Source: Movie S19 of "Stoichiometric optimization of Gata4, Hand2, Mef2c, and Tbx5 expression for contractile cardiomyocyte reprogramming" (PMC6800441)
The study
The authors use retroviruses to express four heart transcription factors (Gata4, Hand2, Mef2c, Tbx5) in mouse embryonic fibroblasts, from single constructs that differ in the order of the four genes and so in the relative protein levels. They test how this affects conversion to induced cardiomyocyte-like cells.

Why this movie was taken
It is one of four live movies (S19-S22) made to relate sarcomere organisation to cell behaviour. The fibroblasts come from Titin-eGFP reporter knock-in mice and received the construct with the order Mef2c-Gata4-Tbx5-Hand2 (M-G-T-H). Green is Titin-eGFP, which the paper uses to label the M-band of the sarcomere. Single panel, single channel, filmed at day 18 after transduction with a 40X objective on an epifluorescence microscope. No clock or scale bar is visible, and the frame interval is not stated. The file has 357 frames, of which only about 96 are distinct, so many are repeats.

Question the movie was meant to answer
How are the Titin-eGFP structures arranged in these living cells, and what, if anything, do they do over time?

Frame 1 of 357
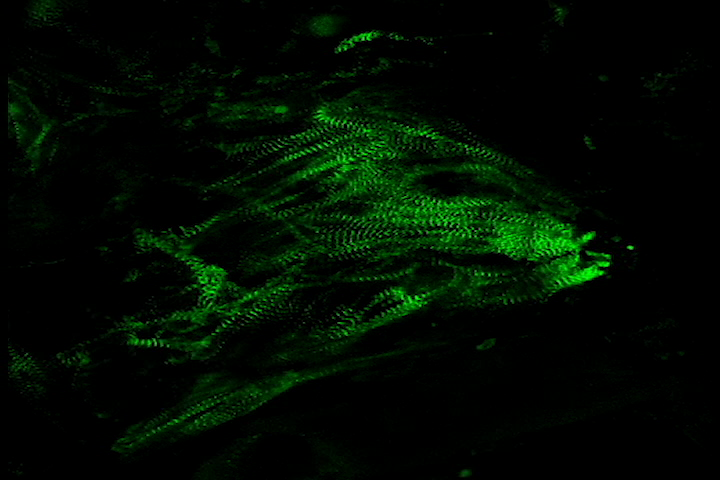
By day 18 this fibroblast-derived cell has built a contractile apparatus. Its Titin-eGFP is stacked into regular cross-stripes along many myofibrils, and since fibroblasts normally make no sarcomeres, the four factors have evidently switched on a muscle programme. In striated muscle, each titin molecule spans half a sarcomere, from Z-disc to M-band, acting as a spring and helping to hold the myosin filaments central. The tag here marks the M-band, so each stripe should be the middle of one sarcomere, and the gap between stripes reports sarcomere length. When calcium rises, myosin pulls actin inward and neighbouring M-bands draw together; as it falls, they move apart again.

The myofibrils fan across the large cell and converge on a dense, bright end, probably where they anchor and pass force to the substrate or a neighbour. In places adjacent fibrils hold their stripes in register as broad curved bands, while elsewhere thin fibrils run separately at differing angles, so alignment is good locally but incomplete. They part around dark ovals, at least one probably a nucleus. A slimmer neighbour has finer parallel striations, and other cells show only fragments, suggesting uneven conversion.

One frame cannot show whether this machinery works; the movie tests whether the sarcomeres shorten, and whether they do so together.

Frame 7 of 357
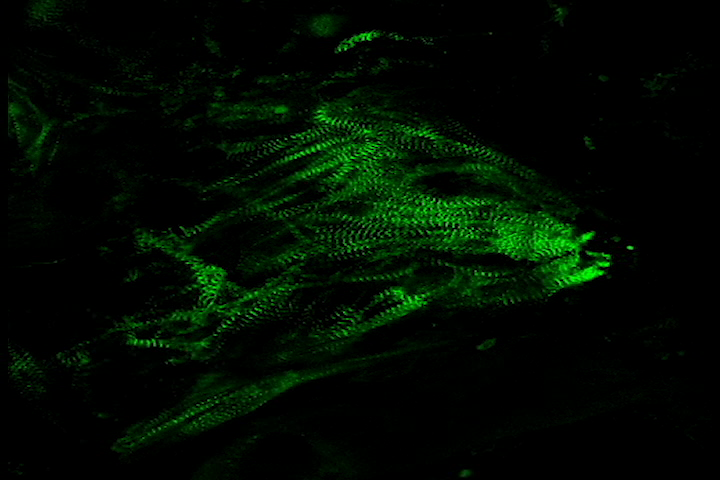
The large cell does not beat as a whole, but small parts of its contractile apparatus are already working separately. In the first view, M-bands in the slanted strand that skirts the dark oval sit drawn together from both sides. By frame 7 that strand has slackened, while the upper bend of the fan has slid toward the anchorage by about a sixth of a sarcomere, and a short stretch of the central bundle near the dense end has shifted slightly too. The anchorage tip, the slimmer neighbour and nearby debris keep their places, so the dish has not moved.

Myosin is probably letting go in one strand and beginning to pull in another. Titin need not change in amount, because rearranged M-bands alone would alter how bright and crisp a bundle looks. Passive dragging by a neighbouring fibril remains possible for the bend. Each camera view is held for about six frames, so the change from one view to the next looks abrupt whatever its true speed.

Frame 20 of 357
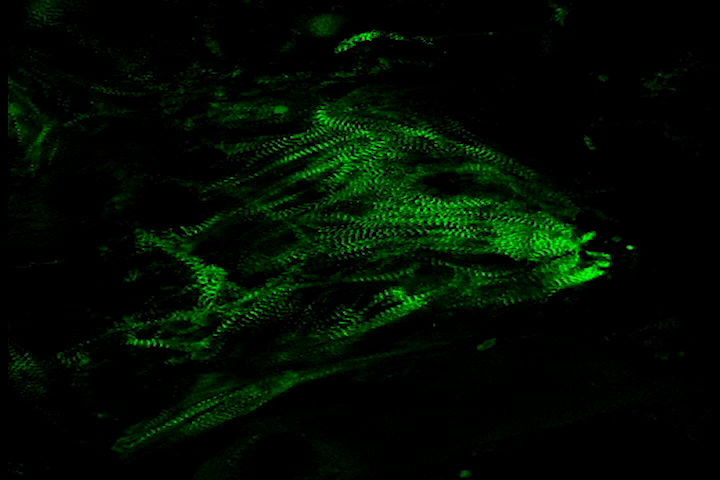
The large cell keeps pulling in its upper bend and now engages a second group of sarcomeres, along the upper part of the central bundle. In the bend, M-bands on either side first move toward each other, by about a quarter of a sarcomere each, and the region is still displaced at frame 20. By then the central bundle's upper strand is also drawn together: its free end has moved toward the anchorage, and the part nearer the anchorage has moved away from it, by well under a quarter of a sarcomere. Nearby debris, the anchorage tip and the slimmer neighbour stay put.

Motion inward from both ends means that the M-bands between have come closer by roughly 2% on average, as expected if myosin is shortening those sarcomeres. A strand merely dragged from one end would move in one direction. The lower part of the same bundle hardly changes, so activation does not yet spread evenly even among neighbouring myofibrils. Calcium may be rising locally, but nothing here reports it.

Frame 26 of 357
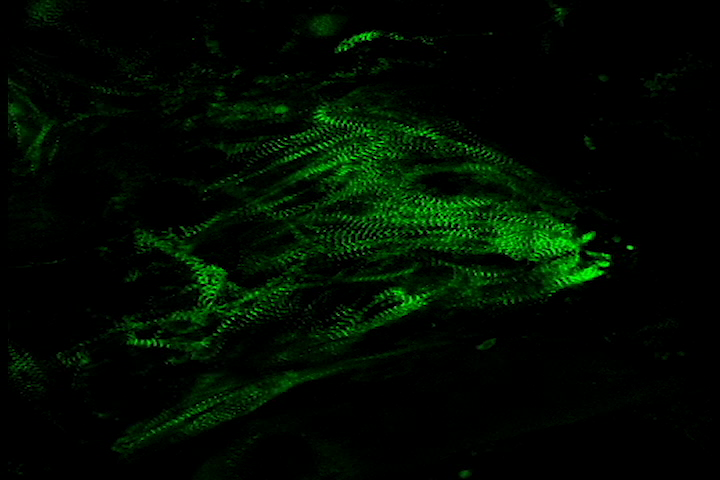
The large cell relaxes where it had just been pulling and contracts somewhere else. The upper bend and the central bundle's upper strand return to their earlier positions, so those sarcomeres have lengthened again. In the same view the slanted strand skirting the dark oval draws together from both sides, in the pattern it had at the start, so this part of the fan is probably active again and not just settling. The thin fibril below the central bundle loses its row of beads and looks like a smooth line, perhaps because it shifted during the exposure or tilted.

Release in one bundle while another shortens is hard to explain by refocusing, which should affect neighbouring fibrils together. Probably myosin is detaching in the bend and central strand, helped back by titin, while a separate rise in calcium or a mechanical trigger engages the slanted strand. The cell appears to run its myofibrils as loosely linked units. The anchorage and slimmer neighbour hold nearly still.

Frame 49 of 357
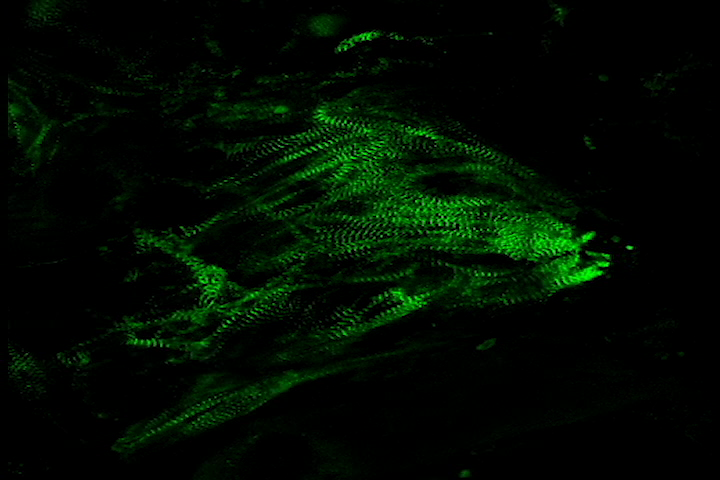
The large cell rests over most of its length, but fibrils in its lower part, far from the anchorage, make the clearest contraction so far. Early in this interval their M-bands crowd into a dense clump: in one short run the spacing drops by about a quarter, while the sarcomeres next to it stretch by about a quarter or more. The disturbance persists into the following view, and near frame 46 the stripes are evenly spaced again. The slanted strand by the dark oval stays shortened at first and then relaxes, and the thin fibril regains its beads.

Changes in M-band spacing this large show sarcomeres themselves shortening and lengthening, beyond simple displacement. Probably calcium engages myosin strongly in one segment, and its weaker neighbours in series are pulled out, titin resisting the stretch. In human stem-cell-derived cardiomyocytes on stiff surfaces, sarcomeres compete in such a tug-of-war while the cell as a whole shortens little [PMC13574337]. Even recovery indicates that nothing tore or was rebuilt.

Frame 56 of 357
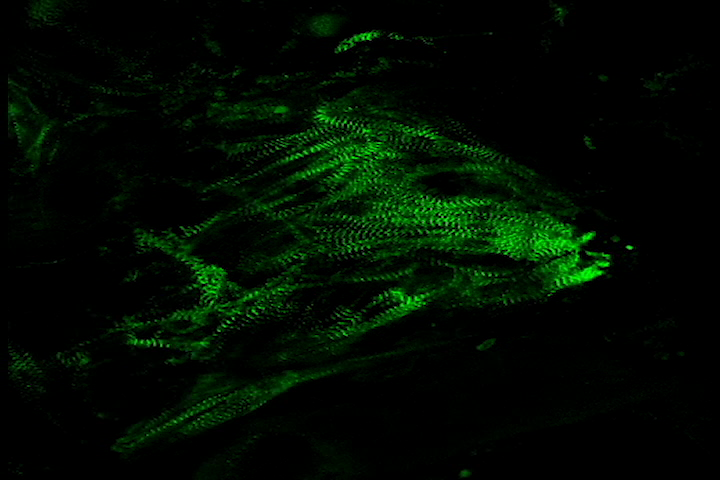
The large cell contracts its upper fan, in a larger group of myofibrils than it used there before. By frame 56 the long strips at the outer end of the fan have moved toward the bend by about a third of a sarcomere, and fibrils on the other side of the bend have edged the opposite way, so the fan is drawn in on itself. The lower fibrils that crowded earlier are displaced again, but this time without such a dense clump. The central bundle and its free end, the anchorage and the beaded thin fibril keep their places.

Inward motion from both sides suits active shortening around the bend, with the outer strips hauled along because they lie in series. The fan evidently can shorten while the central bundle rests, so neither is simply following the other. A local calcium rise in the upper part of the cell would explain this, though no calcium is measured. The preceding quiet spell is short once held views are allowed for, so it does not show a regular pause between beats.

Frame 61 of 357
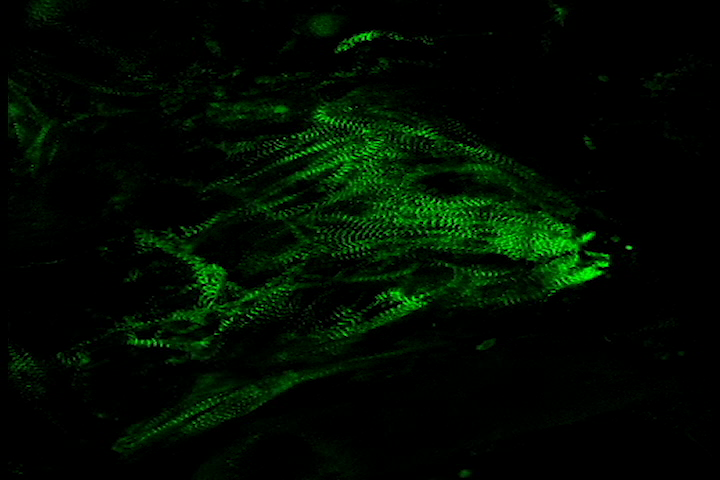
The large cell's activity moves on through the apparatus: part of the fan lets go while deeper bundles begin to pull. The outer strips of the fan slip back from the bend, although fibrils along the upper edge remain displaced. Meanwhile the lower rim of the central bundle slides toward the anchorage by about a quarter of a sarcomere, M-bands farther along the bundle move slightly the other way, and the short lower fibrils also shift. The thin fibril between them loses most of its beads. The anchorage and slimmer neighbour barely move.

The central bundle is therefore shortening locally as the fan relaxes. Probably activation, or the mechanical pull it creates, reaches different myofibrils at different times. A calcium wave crossing the cell could do this, and so could separate local releases; the spacing between camera views is unknown, so the order does not prove spread. The thin fibril may be dragged by the bundles on either side of it, since its blur appears as they move.

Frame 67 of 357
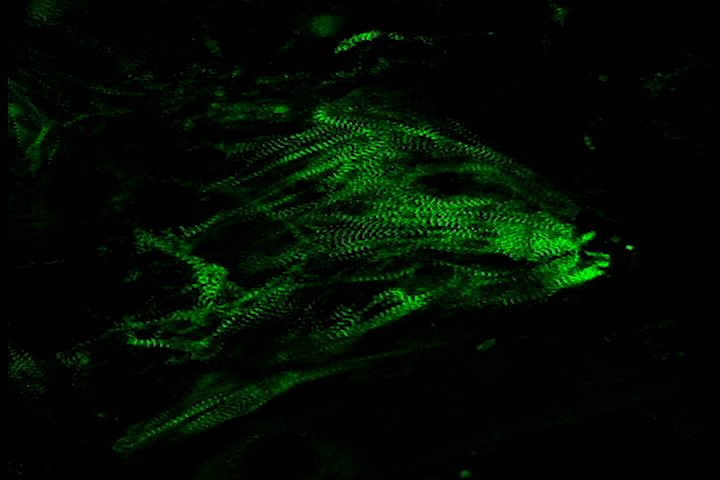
The large cell comes fully to rest, the quietest state of its myofibrils so far. The fan, the central bundle and the short lower fibrils all return to evenly spaced M-bands, and the thin fibril regains its row of beads. The lower rim of the central bundle moves back away from the anchorage by about a quarter of a sarcomere, and the fibrils along the upper edge return as well.

This is a real return stroke in bundles that had just been displaced, with M-bands moving apart again where they had drawn together. Probably calcium has fallen across the cell, myosin heads are detached, and titin and the surrounding elastic structures have brought each fibril back to its own resting position. Return to the same places after contractions in different bundles shows that the apparatus behaves elastically and is not remodelled by each episode. Widespread sharpening could also come from a small focus change, but that would not carry separate bundles back along their own axes.

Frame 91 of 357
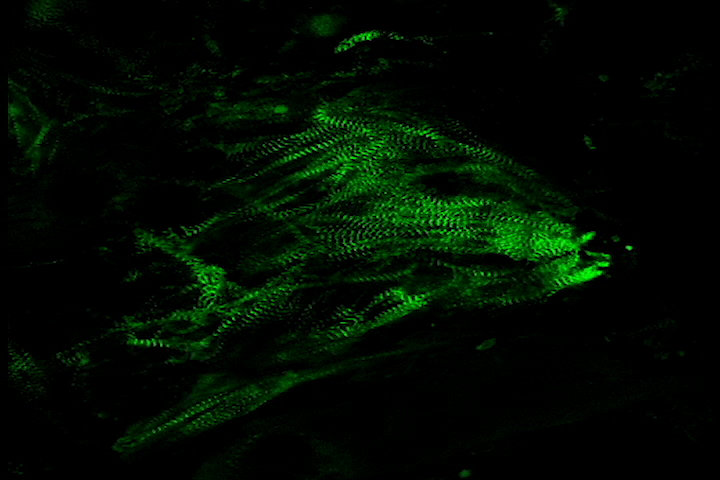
The large cell leaves its rest in small, separate contractions, so what repeats is local activity and not one regular beat. The top of the bend flickers first, and the cell is almost still again near frame 80. The slanted strand by the dark oval then draws together near frame 86, just as it did near frames 1 and 26. By frame 91 it has eased, and the central bundle is active: its half nearer the anchorage has moved away from the anchorage by about a fifth of a sarcomere, while parts of the free end moved slightly toward it. The short lower fibrils shift too, and the thin fibril softens.

Inward motion from both ends shortens the bundle by roughly 1–2%. The dense end itself hardly follows, so the sarcomeres between probably give a little. The slanted strand's recurrent activity suggests that it is an easily excited unit, perhaps near a favoured site of calcium release, but that is a guess. No common rhythm links these episodes.

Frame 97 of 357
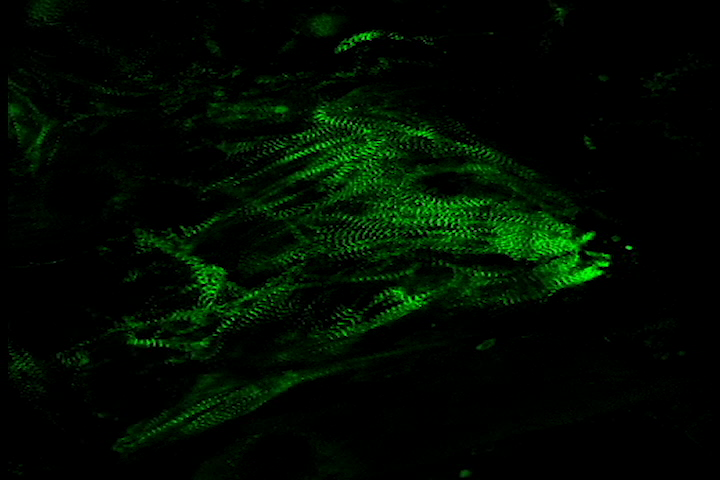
The large cell relaxes its central bundle and, in the same view, pulls again in the fan. The central M-bands return close to their resting places, the short lower fibrils settle, and the thin fibril recovers its beads. The upper bend instead shifts toward the anchorage by about a sixth of a sarcomere, and fibrils along the upper edge move the other way by more, so their M-bands draw together between the two.

The central sarcomeres have therefore lengthened while those above have shortened. Probably myosin detaches in one bundle as a separate activation begins in another, with titin helping the released sarcomeres back to length. Such exchange argues against a single calcium transient switching the whole cell on and off together. Part of the fan's motion could still be passive, as tension redistributes when its neighbour lets go, and nothing here measures force directly. The anchorage tip stays put.

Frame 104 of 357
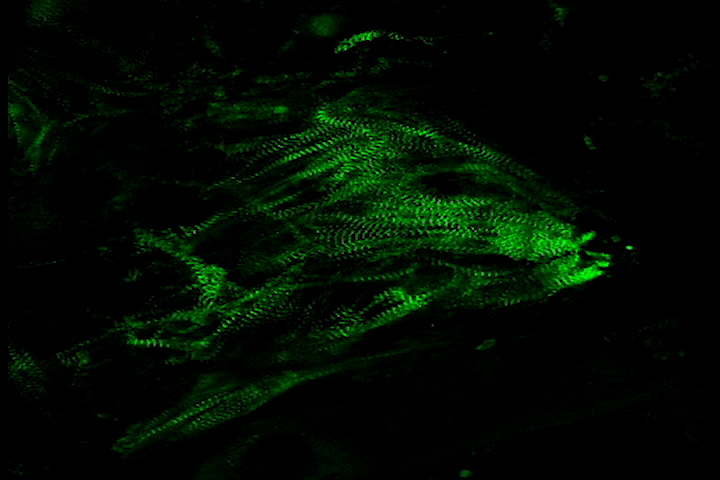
The large cell lets go here; it does not fire again. The upper bend slips back away from the anchorage to its resting place, and the fibrils along the upper edge return the other way, so sarcomeres that had drawn together move apart again. The central bundle and thin fibril keep their even stripes. Only small patches remain disturbed, in the lower slanted bundles and along the upper edge. Stripes look doubled just before because one frame interleaves the rows of two camera views; this shows that the fibrils changed position but not when they began to move.

Probably calcium has fallen in the fan and myosin is detaching, while titin and neighbouring elastic structures draw the bend home. The distance recovered matches the earlier displacement, so the fibrils are held by elastic links and keep no lasting set. With most of the cell quiet, this is the nearest return to full rest since frame 80.

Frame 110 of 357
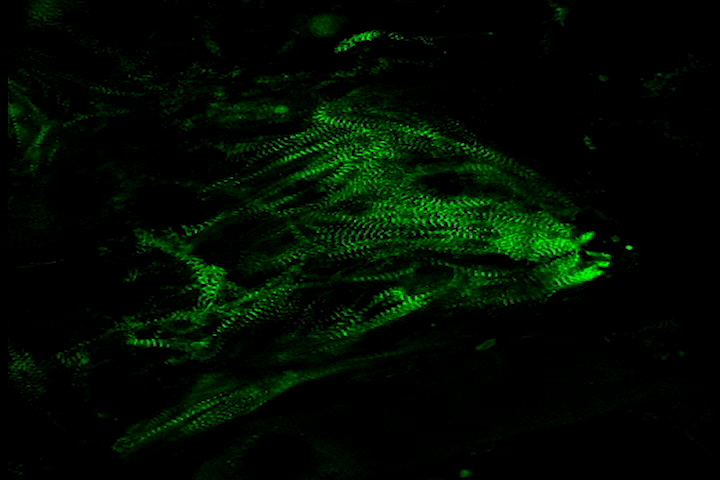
The large cell contracts again, in at least two groups of myofibrils at once. Outer slanted fibrils move toward the bend by about a fifth of a sarcomere, and fibrils along the upper edge move the opposite way, drawing the fan together. A long fibril running from the cell's far end into the upper part of the central bundle is also pulled toward the anchorage, with the bundle beyond it edging the other way. The lower part of the central bundle, the thin fibril and the anchorage tip hardly move.

M-bands approaching from both sides point to active shortening within each group. The two may share a calcium rise that reaches the upper half of the cell, or mechanical pull in one may stretch and trigger the other; nothing measured here separates these. Much of the central bundle still rests, so a single cell-wide activation is unlikely. What looks like an initial hold is one camera view repeated, and says nothing about how fast the sarcomeres shortened.

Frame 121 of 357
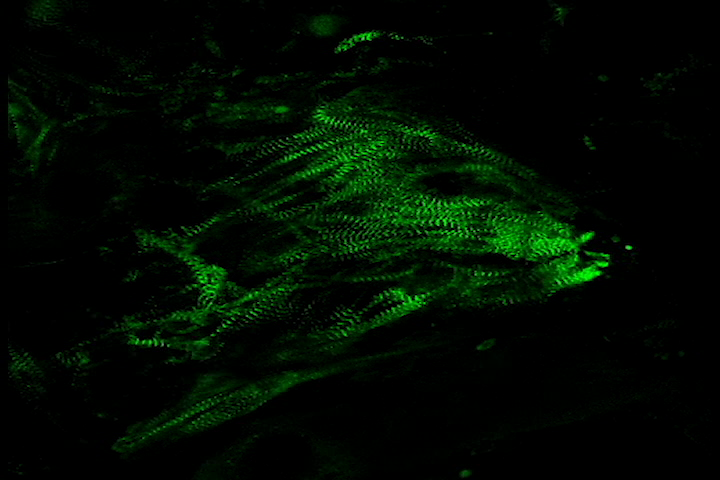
The large cell makes its strongest contraction yet, and most of its central bundle takes part. First the fan relaxes, the slanted strand by the dark oval draws together and the thin fibril blurs. By frame 121 that strand has released and the thin fibril is beaded again, while the central bundle shortens from both ends: its free end moves about a third of a sarcomere toward the anchorage, and its other end moves nearly as far away from the anchorage. The whole bundle loses about 2–3% of its length, and its M-bands toward the free end come about 6% closer.

These are shortened sarcomeres, as expected when myosin slides actin inward in many myofibrils together. A far-end strand is pulled along, and parts of the fan move too. The anchorage tip gives by only about a tenth of a sarcomere, so structures beyond the bundle must stretch, titin probably among them. A wider calcium rise would explain the recruitment, but is not measured. The slimmer neighbour does not join in.

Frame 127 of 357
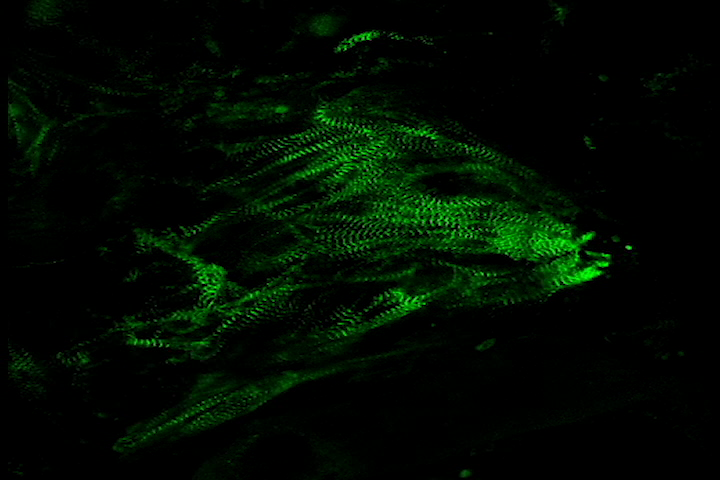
The large cell releases its central contraction almost completely. The free end of the bundle moves back from the anchorage, the other end moves back toward it, and the M-bands regain their resting spacing and curved register. This is a full return stroke by the same sarcomeres that had just shortened. It takes no more than the step from one camera view to the next.

Probably calcium falls and myosin detaches across the bundle, while stretched titin and the dense end's elastic structures return it to length. Contraction and relaxation with matching distances are what a beat requires, so this bundle at least can complete one. Rest is not universal: the upper bend is still drawn slightly toward the anchorage, the short lower fibrils shift, and the thin fibril loses some of its beads. These groups again follow their own timing, or adjust as the large bundle's pull disappears.

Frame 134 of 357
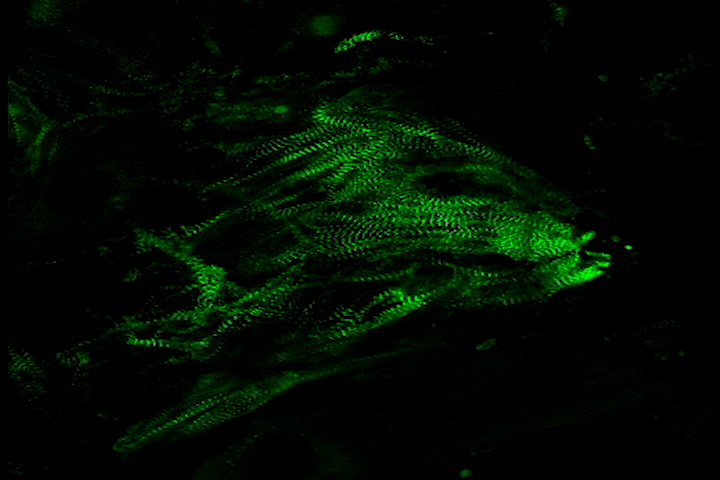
The large cell pulls again, with a different set of myofibrils. A long fibril from the lower edge of the fan moves toward the anchorage, and the upper strand of the central bundle that continues it moves the other way, by up to about a fifth of a sarcomere, so M-bands between them draw together. Far from the anchorage, the lower fibrils crowd into the same kind of dense clump that they formed near frame 31. The upper bend returns to rest, the thin fibril regains its beads, and the rest of the central bundle stays quiet.

The same lower fibrils crowding at the same place suggests a preferred site of activation or a weak stretch that yields there. The two active groups run at differing angles and are well separated, so they could share a calcium rise or fire independently. Stripes appear doubled just before because one frame interleaves two camera views, which confirms displacement but not its timing. The anchorage and slimmer neighbour stay in place.

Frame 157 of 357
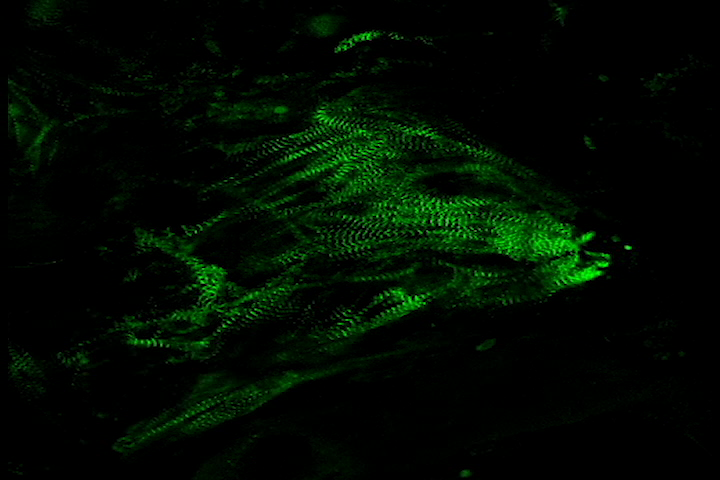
The large cell passes activity from one bundle to another and does not simply relax. Near frame 140 the lower fibrils far from the anchorage are still displaced and the slanted strand by the dark oval draws together, as it has several times. Near frame 146 the lower fibrils regain even spacing, but the upper and middle strands of the central bundle shorten from both ends, by about a tenth of a sarcomere at the free end and a fifth at the other. The cell is nearly quiet near frame 151; then, by frame 157, the upper bend has slid away from the anchorage by about a quarter of a sarcomere.

Each group recovers while another pulls, so relaxation is complete locally but rarely cell-wide. Probably calcium rises in patches, or links between myofibrils are too weak to make them work together. In the mouse heart-forming region, calcium oscillations also begin asynchronously before regular beating [PMC5059139], which may be a useful parallel for an incompletely matured cell.

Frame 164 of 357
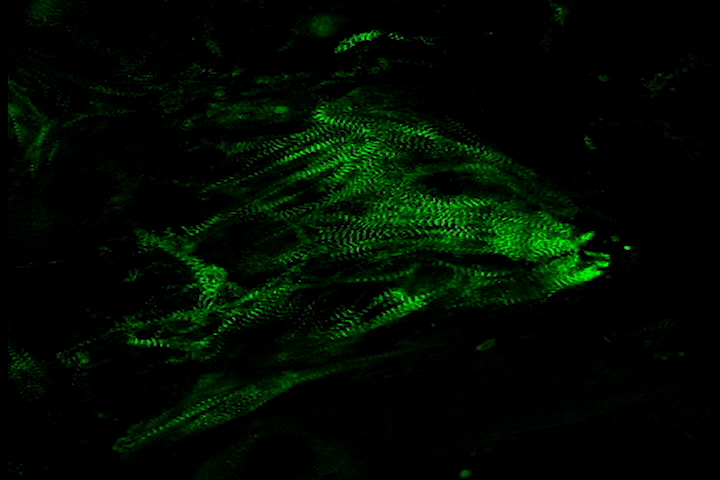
The large cell contracts more widely than before, with the central bundle shortening from both ends. Its free end moves toward the anchorage by roughly a quarter to two-fifths of a sarcomere, and the end near the anchorage moves away from it by a similar amount, so the bundle loses about 3% of its length. The dense end is drawn inward too, while its tip gives only slightly. A strand at the cell's far end is pulled along, the upper fan shifts, and the short lower and thin fibrils are also disturbed.

This repeats the central contraction near frame 121 and recruits more of the cell, as expected if a larger calcium rise engages myosin in many myofibrils at once. Doubled stripes just before are two camera views interleaved, so they give no onset time. Because both ends move inward, M-bands between them must be closer on average; the cell is not purely isometric. The firm tip and the stretch it forces on other structures probably limit the shortening.

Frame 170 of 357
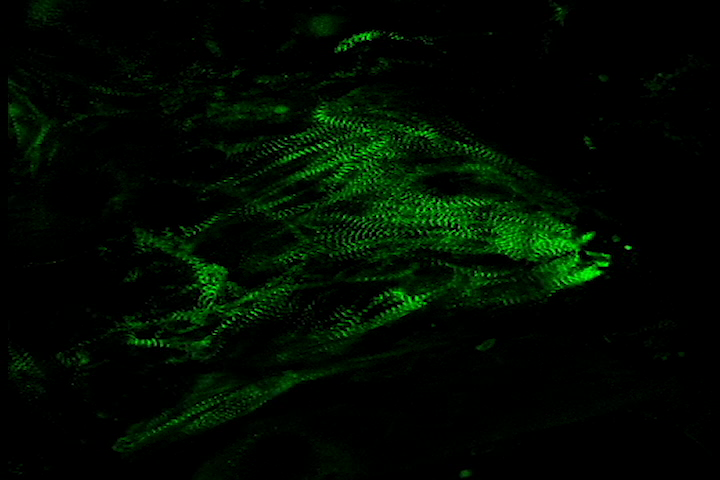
The large cell relaxes here; its pull does not deepen. The central bundle's free end moves back away from the anchorage, the other end and the dense region move back toward it, and the M-bands return nearly to resting spacing. The far-end strand and upper bend recover as well. Small disturbances remain along the upper edge, among the short lower fibrils and in the thin fibril, which is still poorly beaded.

Release of this wide contraction within one step between camera views matches the earlier one after frame 121, so the bundle has now completed two contraction-and-return cycles. Probably calcium falls and cross-bridges detach together, and titin with its elastic surroundings restores length. The thin fibril lags behind in both cases, which would suit a weak fibril being dragged and then settling, although its own activation cannot be excluded. Recovery to nearly the same positions again shows elastic behaviour without lasting disarray.

